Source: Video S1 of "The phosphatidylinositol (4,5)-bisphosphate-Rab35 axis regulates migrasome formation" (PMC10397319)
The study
The authors use cultured NRK (rat kidney) cells to study migrasomes, vesicular organelles known from earlier work to form on retraction fibres, the thin membrane strands left at the trailing edge of migrating cells, at their ends or branch points. They ask whether the lipid PI(4,5)P2 has a role in how migrasomes form.

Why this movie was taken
It is part of the basic description of PI(4,5)P2 in living, untreated cells, with no knockout or drug. The cells stably express PH-GFP (green), the PH domain of PLCγ, a probe that binds PI(4,5)P2, and TSPAN4-mCherry (red), a tetraspanin used as a migrasome marker; overlap looks yellow. Single merged panel, live structured illumination microscopy (SIM), one frame every 5 min, 19 frames. The printed clock runs from 00:00 to 01:30, which fits hours:minutes (90 min). Scale bar 10 µm.

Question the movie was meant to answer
Where and when do the PI(4,5)P2 probe and TSPAN4 signals appear or change along the retraction fibres over time, and how do the two compare?

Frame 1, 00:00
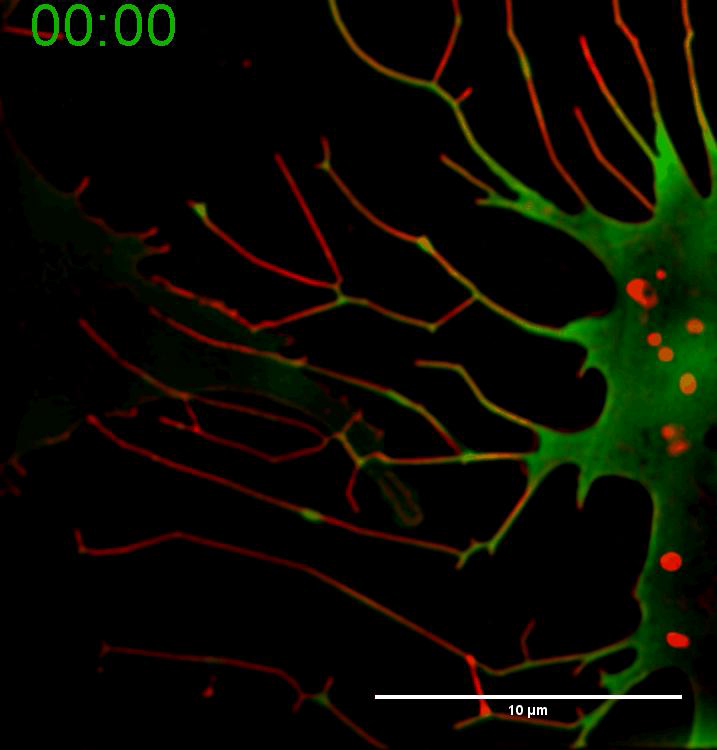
A migrating NRK cell, its body and scalloped rear margin in view, is attached to the substrate by long, branched retraction fibres: membrane tubes drawn out where adhesions hold while the cell body pulls away, probably toward the side opposite the fibres. From earlier work, migrasomes swell at the tips and branch points of such fibres as tetraspanins, including TSPAN4, and cholesterol gather into stiffened membrane domains. PI(4,5)P2 is a plasma-membrane lipid made by PIP5 kinases that recruits many effectors. The movie can show whether its probe concentrates at future migrasome sites, and whether it does so before, with or after TSPAN4.

At this moment the fibres are laid out but essentially free of round migrasomes; a few branch points and bends have only small, angular swellings, several relatively rich in PH-GFP. TSPAN4 runs along nearly every fibre and dominates many distal stretches, while PH-GFP is strongest in the cell body and fibre bases. Because unbound PH-GFP is also cytosolic, signal in thick regions may partly reflect volume rather than lipid. Inside the cell, TSPAN4 fills rounded compartments, probably endosomes or lysosomes, with comparatively little PH-GFP. A neighbouring cell expressing little probe lies among the distal fibres.

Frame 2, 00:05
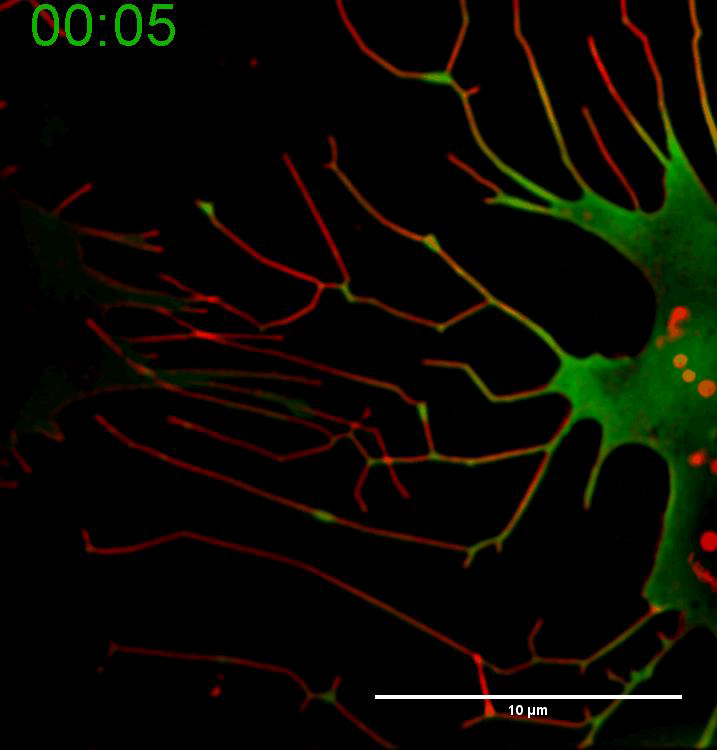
The cell keeps pulling its rear away and turning it into retraction fibres. The scalloped margin and its endosome-like TSPAN4 compartments retreat, by roughly 1 µm in places. One short spur lengthens clearly: its tip stays put while its base withdraws, as expected if the tip is anchored. Elsewhere a fibre gains a sharp bend as its base shifts, so it is probably pinned at the kink, with tension straightening the membrane between attachments.

Two angular, PH-GFP-rich swellings are now more obvious, one at a branch point on an upper fibre and one at a new bend in the central network. TSPAN4 shows no matching local rise, but the PH-GFP could mark PI(4,5)P2-rich membrane or simply cytosol pooled where the tube widens. Neither is yet a round migrasome, and most older swellings persist unchanged.

The neighbour also retracts, and its broad process thins to TSPAN4-positive strands, so some distal fibres belong to it.

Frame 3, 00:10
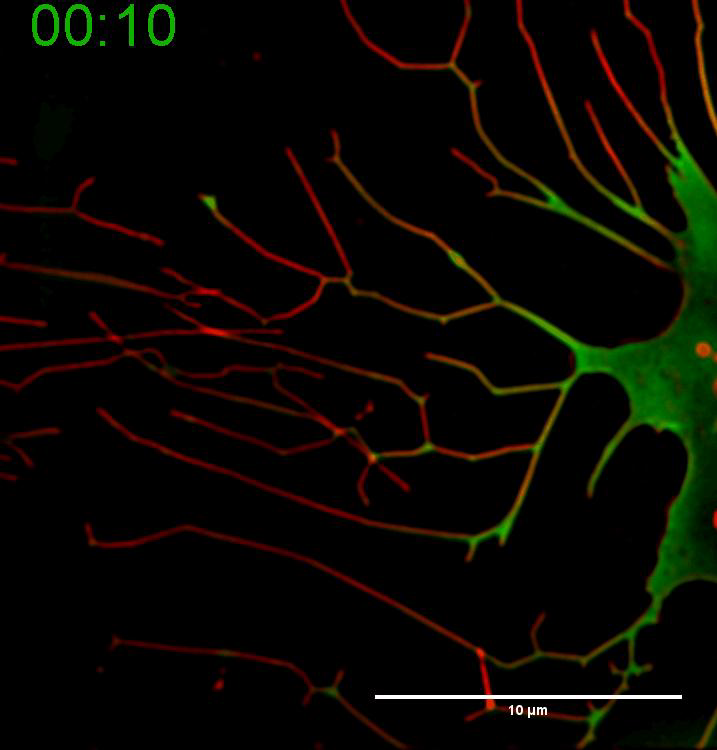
The cell turns a whole rear lobe into retraction fibres: the upper protrusion retreats by about 3 µm, faster than the neighbouring margin (roughly 1 µm), and thins into two strands. Where older fibres join them, small triangular junctions stay behind, rich in PH-GFP. They may hold leftover cytoplasm, PI(4,5)P2-rich membrane, or both.

Earlier PH-GFP-rich swellings prove unstable. The one on the upper branch point and the one on the long lower fibre have flattened into thin tube, and the one at the central bend has largely gone. Another now sits about 1 µm closer to the cell body, off the bend it occupied, as if it slid along the fibre. Such mobility suggests cytosol or membrane being redistributed, probably under tension, rather than committed migrasome sites. The angular swelling near one fibre tip persists, without an obvious matching TSPAN4 rise.

The neighbour has withdrawn almost entirely, leaving strands with TSPAN4 but little probe. No round migrasome is evident yet.

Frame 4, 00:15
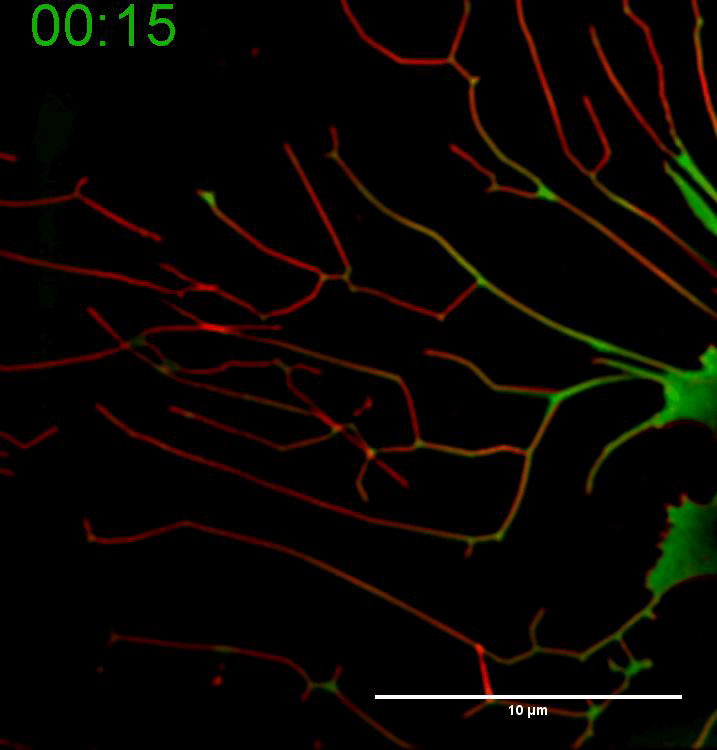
The cell's rear now retracts fastest so far, and whole margins turn into fibre. The central lobe retreats about 3 µm, and the broad margin linking it to its neighbours leaves the field, as do the endosome-like TSPAN4 compartments. Where the lobe's blunt end had been, a short spur remains, probably held by an adhesion that outlasted retraction.

As fibres stretch, their thick bases thin. The stretch behind the upper PH-GFP-rich junction loses PH-GFP relative to TSPAN4, as expected if cytosolic probe drains out, though PI(4,5)P2 could also fall. The spindle-shaped swelling that had slid along its fibre flattens too, and the lower junction thins, further evidence that such swellings are transient.

Some branch points are mobile: one upper junction shifts nearly 2 µm away from the cell while its spur tip stays put and the spur bends. Probably tension makes the two tubes zip together. PH-GFP-rich junctions and the near-tip swelling persist, without clear TSPAN4 enrichment or round migrasomes.

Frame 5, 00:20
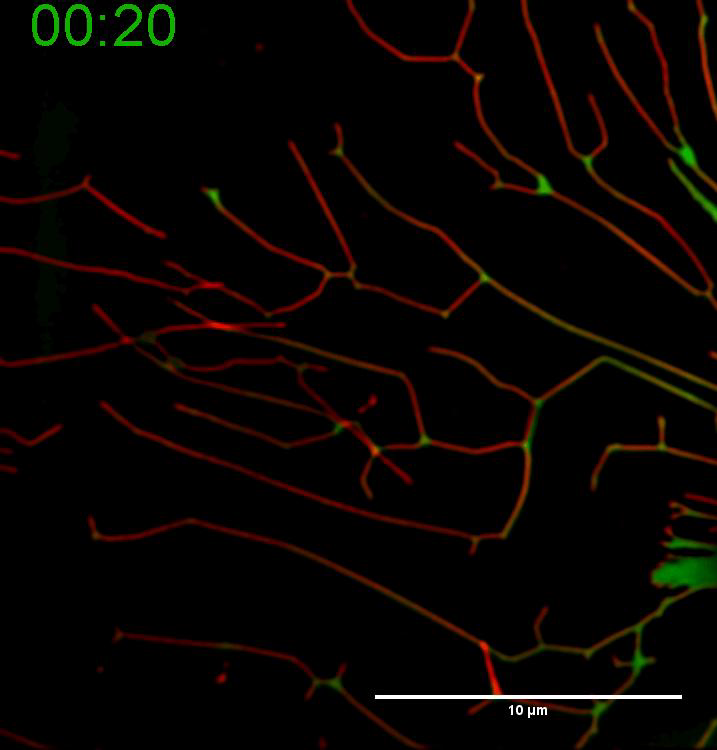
The cell's central lobe withdraws out of the field, leaving only thin tubes held by its old adhesions. A spur about 1 µm long now projects where the lobe's corner was. One fibre bends sharply at the former tip of a neighbouring spur, as if the two zipped together and the anchored tip became the kink. The lower lobe shows how fibres begin: its broad margin collapses to a narrow tongue, and short strands remain whose tips match the former TSPAN4-edged scallop points.

PH-GFP now separates more clearly between fibre shafts and junctions. Several upper shafts lose it relative to TSPAN4, while the upper triangular junction becomes more compact and PH-GFP-rich, and a nearby junction that was barely swollen also gains probe. A central junction gains more modestly. Tension probably squeezes cytosol from tubes into junctions, though local PI(4,5)P2 enrichment fits too. TSPAN4 shows no matching rise, and no round migrasome has formed.

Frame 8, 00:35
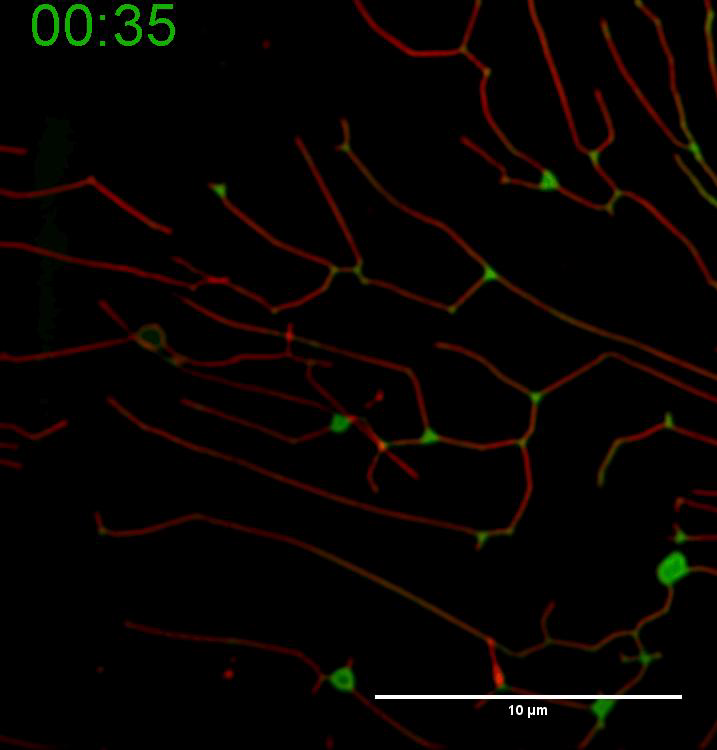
The retraction fibres now begin to form rounded, migrasome-like bodies at junctions that were already PH-GFP-positive. Most growth comes after 00:30: a junction on the lowest long fibre rounds to about 0.8 µm, and the lower lobe's remnant, reduced to a forked strand by then, gathers into a larger body of about 1.05 µm. Two central junctions swell too. A faint junction among the distal fibres opens slightly earlier into a ring, about 0.9 µm wide by 00:35.

In the distal ring and the lowest body PH-GFP is stronger at the edge than inside, which favours probe on the membrane over simple cytosol pooling, although SIM can exaggerate edges; the other bodies are still filled evenly. Many shafts lose PH-GFP meanwhile. TSPAN4 starts to build on the ring and only thinly rims the lowest body, staying below the level of nearby shafts at both, so the PI(4,5)P2 probe leads here. One TSPAN4-rich segment near the bottom bulges with little PH-GFP.

Not every junction matures: two near the cell side shrink. Two upper fibres zip together by about 4 µm, mostly by 00:25, then stop, probably once tension balances.

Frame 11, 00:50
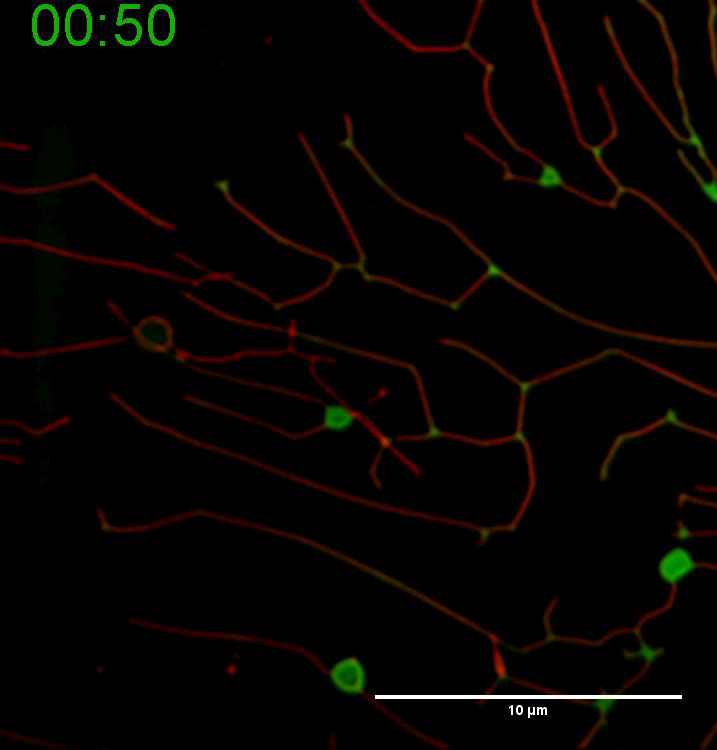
The retraction fibres now sort their junctions into a few that mature and others that collapse. The ring among the distal fibres widens from about 0.9 to 1.2 µm. The body on the lowest fibre rounds to about 1.1 µm, and its short side spurs disappear, probably absorbed as membrane feeds the swelling. One central body also grows, from about 0.6 to 0.85 µm, while its neighbour, swollen at 00:35, shrinks and loses PH-GFP, as does a junction near the bottom. So early PH-GFP enrichment does not guarantee a migrasome. In other NRK work swellings poor in TSPAN4 come first, and some shrink back instead of maturing (PMC9950420).

TSPAN4 now follows at sites that grow. The distal ring's rim brightens by about a quarter in TSPAN4 while nearby shafts dim, whereas its PH-GFP thins by over a third. The ring's total PH-GFP hardly changes, so this thinning is mostly dilution over a growing body. The lowest body's rim also gains some TSPAN4 beneath strong PH-GFP, while the body near the cell side stays PH-GFP-dominated. This fits PI(4,5)P2 first, TSPAN4 later.

The network is otherwise nearly still. One long upper fibre swings about 1 µm by 00:40, then holds, probably after an attachment shifted beyond view.

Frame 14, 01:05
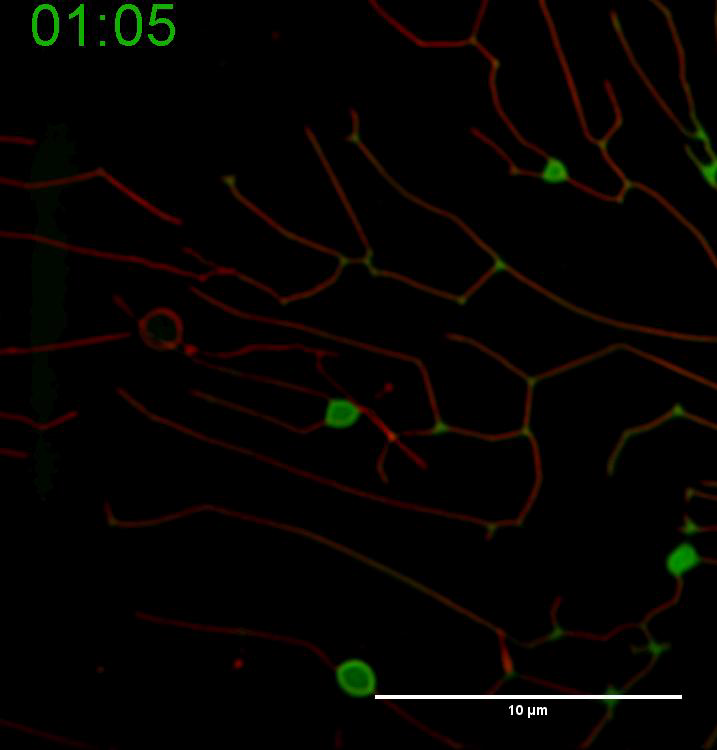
The retraction-fibre network is now almost static, while a few migrasome-like bodies keep maturing at different rates. The distal ring has the furthest-advanced marker exchange: its membrane becomes almost purely TSPAN4-labelled as it widens to about 1.4 µm, and gaps open by 00:55 between it and two distal strands. Its total PH-GFP falls by about 40%, on the rim and inside together, so probe is leaving the whole body. PI(4,5)P2 may be consumed or dispersed, but probe leaking out would look the same. The ring's TSPAN4 holds as all nearby shafts dim, probably from mCherry bleaching, which implies continued TSPAN4 accumulation.

The lowest body swells to about 1.2 µm and becomes a smooth oval with a strong PH-GFP rim. Its thin TSPAN4 rim dims only about as fast as the shafts, so it neither gains nor loses clearly here. The central body grows from about 0.85 to 1.05 µm, still PH-GFP-dominated. The upper junction rounds modestly by 00:55, whereas the body near the cell side becomes slightly smaller and more angular.

One short TSPAN4-positive link between two distal fibres disappears by 00:55; it probably detached or was absorbed, and the upper fibre now runs smoothly past that point.

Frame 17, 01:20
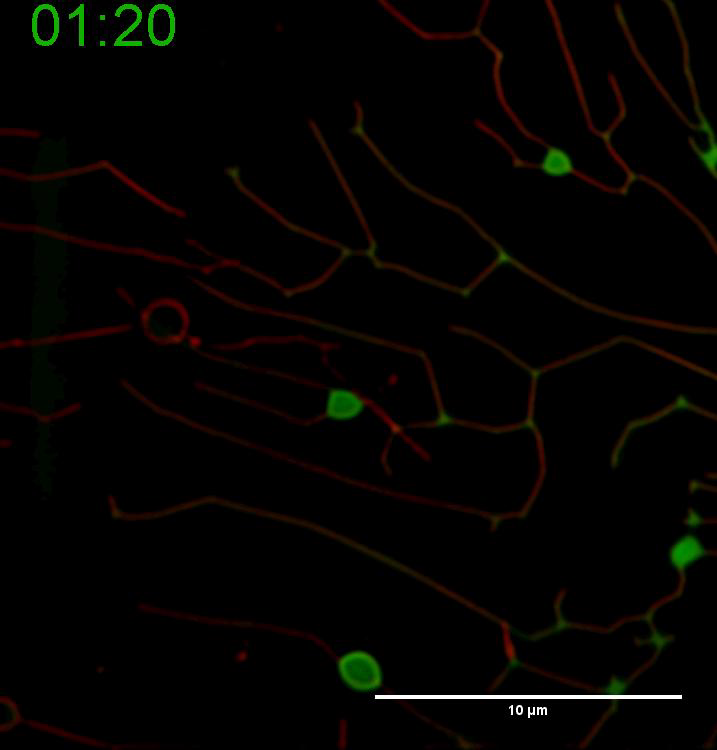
The retraction fibres are now a nearly fixed scaffold, and only a few bodies on them keep maturing. The distal ring widens slowly to about 1.55 µm and parts from the TSPAN4-positive strand beyond a small bead at its side by 01:10. Its TSPAN4 rim stays bright while the PH-GFP residue inside dwindles to a faint patch against one side. The lowest body also grows, to roughly 1.3 µm, with a rim still strongly PH-GFP; its thinner TSPAN4 rim keeps its brightness while nearby shafts fade by about a fifth, so it is probably gaining TSPAN4 slowly. The upper junction rounds to about 0.9 µm, and TSPAN4 clears from its centre into a rim while PH-GFP fills it almost evenly. Migrasome-like bodies therefore mature out of step.

Several upper shafts lose TSPAN4 relative to PH-GFP. The TSPAN4 signal falls across the whole network while PH-GFP does not, so mCherry bleaching is the likelier cause than redistribution.

Part of a second ring, its edge labelled by TSPAN4 with weaker PH-GFP, comes into view on a fibre at the field's edge between 01:15 and 01:20. It either swelled there or slid in; its earlier PH-GFP is unknown, so it does not test the order. The TSPAN4-rich bulge near the bottom slims instead of rounding.

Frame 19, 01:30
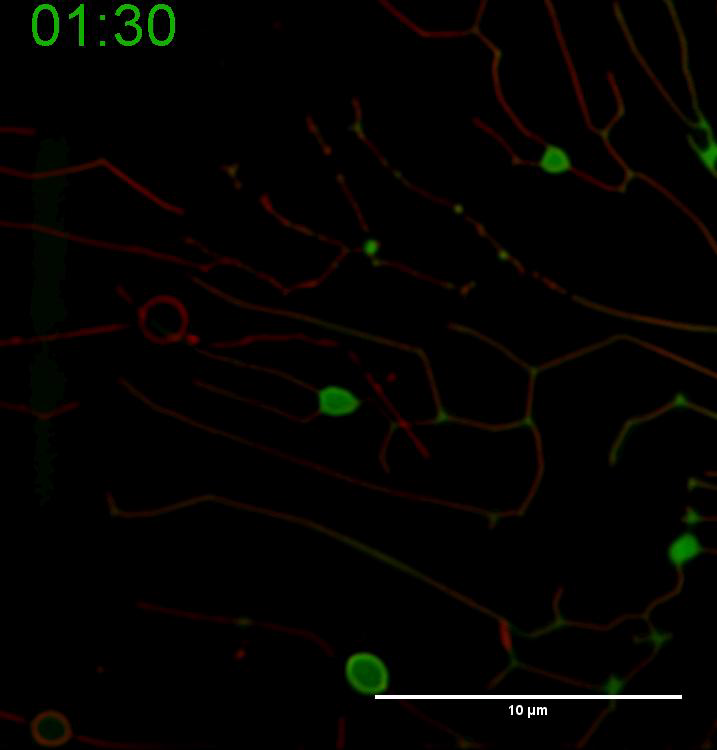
Part of the retraction-fibre scaffold now breaks up. A gap opens in one long upper fibre by 01:25, and by 01:30 this fibre and its connected neighbours have become fragments and beads, some PH-GFP-rich, while fibres just below stay intact. Probably the tubes severed, lost tension and pearled, pooling membrane and cytosol into beads; phototoxicity may contribute. A junction there gains PH-GFP before the beading and rounds up, so this signal need not mark a maturing migrasome.

Larger bodies also lose connections. The lowest body separates visibly from its distal fibre by 01:25 and shifts slightly. Its rim stays PH-GFP-dominated, but its TSPAN4 rim has not dimmed although the shafts have, so TSPAN4 is probably still accumulating. The central body parts from its TSPAN4-rich strand after 01:25 and becomes pointed.

The second ring slid more than 1.5 µm into view by 01:25, so it formed elsewhere; it carries appreciable PH-GFP with TSPAN4. The first ring, now about 1.6 µm wide, stays TSPAN4-rimmed with almost no PH-GFP left. PH-GFP often leads, but clear later TSPAN4 dominance was followed at only one body.

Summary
Migrating NRK cells leave retraction fibres where adhesions hold while the rear withdraws, and the fibres' junctions can swell into migrasomes. From 00:00 to about 00:20 the cell turned its lobes into branched tubes, and a neighbour with little probe did the same. Fibres bent at probable anchors and some zipped together. Early PH-GFP-rich swellings were mostly unstable, flattening or sliding, while shafts lost PH-GFP relative to TSPAN4 and some junctions kept or gained it.

Between about 00:30 and 00:50 a few junctions rounded into migrasome-like bodies and others collapsed, probably as membrane and cytosol redistributed under tension. The cell body had by then left the field. From 00:50 the network was nearly still. One distal body widened from about 0.9 µm at 00:35 to 1.6 µm at 01:30 as its rim became TSPAN4-dominated, while the lowest body grew from about 0.8 to 1.3 µm with a strong PH-GFP rim and a thinner TSPAN4 one. By 01:25–01:30 several upper fibres had broken into beads.

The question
Partly answered. TSPAN4 lined nearly all fibres from 00:00, whereas PH-GFP became concentrated at junctions (00:10–00:20). Several of these junctions rounded at 00:35 with TSPAN4 still no stronger than on nearby shafts, so local PH-GFP enrichment preceded visible TSPAN4 enrichment there. At the distal ring, TSPAN4 rose on the rim from 00:30 to about 00:55 and then held while all shafts faded, whereas total PH-GFP was steady to 00:50 and then fell by over 80%. This fits PI(4,5)P2 first, TSPAN4 later, and the two-stage order reported for migrasomes, swelling first and TSPAN4 second (PMC9950420). Only that body showed the full exchange. The lowest body stayed PH-GFP-dominated to 01:30, though its TSPAN4 rim rose to 00:50 and, relative to fading shafts, probably again after 01:05; the central body stayed PH-GFP-dominated. TSPAN4 signal across the field fell by about half from 00:30 to 01:30 while PH-GFP hardly changed, so bleaching hides slow TSPAN4 gains. Cytosolic probe and the merged display also limit the reading, and the movie cannot show that PI(4,5)P2 is required.

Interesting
1. PH-GFP enrichment did not predict fate: some junctions matured, others shrank, and one brightened before its fibre beaded. A threshold of lipid, TSPAN4 recruitment, membrane supply or adhesion may decide. The observation is firm, the cause uncertain. Test by tracking many junctions with PH-GFP, a non-binding PH mutant and a cytosolic volume marker.

2. The one body that became TSPAN4-dominated lies where the low-probe neighbour withdrew. Its weak PH-GFP may partly reflect which cell made it, although it later lost probe from rim and interior together. That could be PI(4,5)P2 turnover or probe leaking out. The location and loss are fairly clear, the parentage and cause guesses. Test with mixed cells carrying distinct labels, a second PI(4,5)P2 sensor and a cytosolic marker to detect leakage.

3. Connected upper fibres fragmented within about 10 min while nearby fibres and most large bodies persisted. This suggests pearling after severing, with TSPAN4-rich or rounded membrane perhaps more resistant. The breakup is certain, the mechanism moderately likely, and phototoxicity possible. Test by laser-cutting single fibres, varying light dose, and comparing TSPAN4-depleted cells.

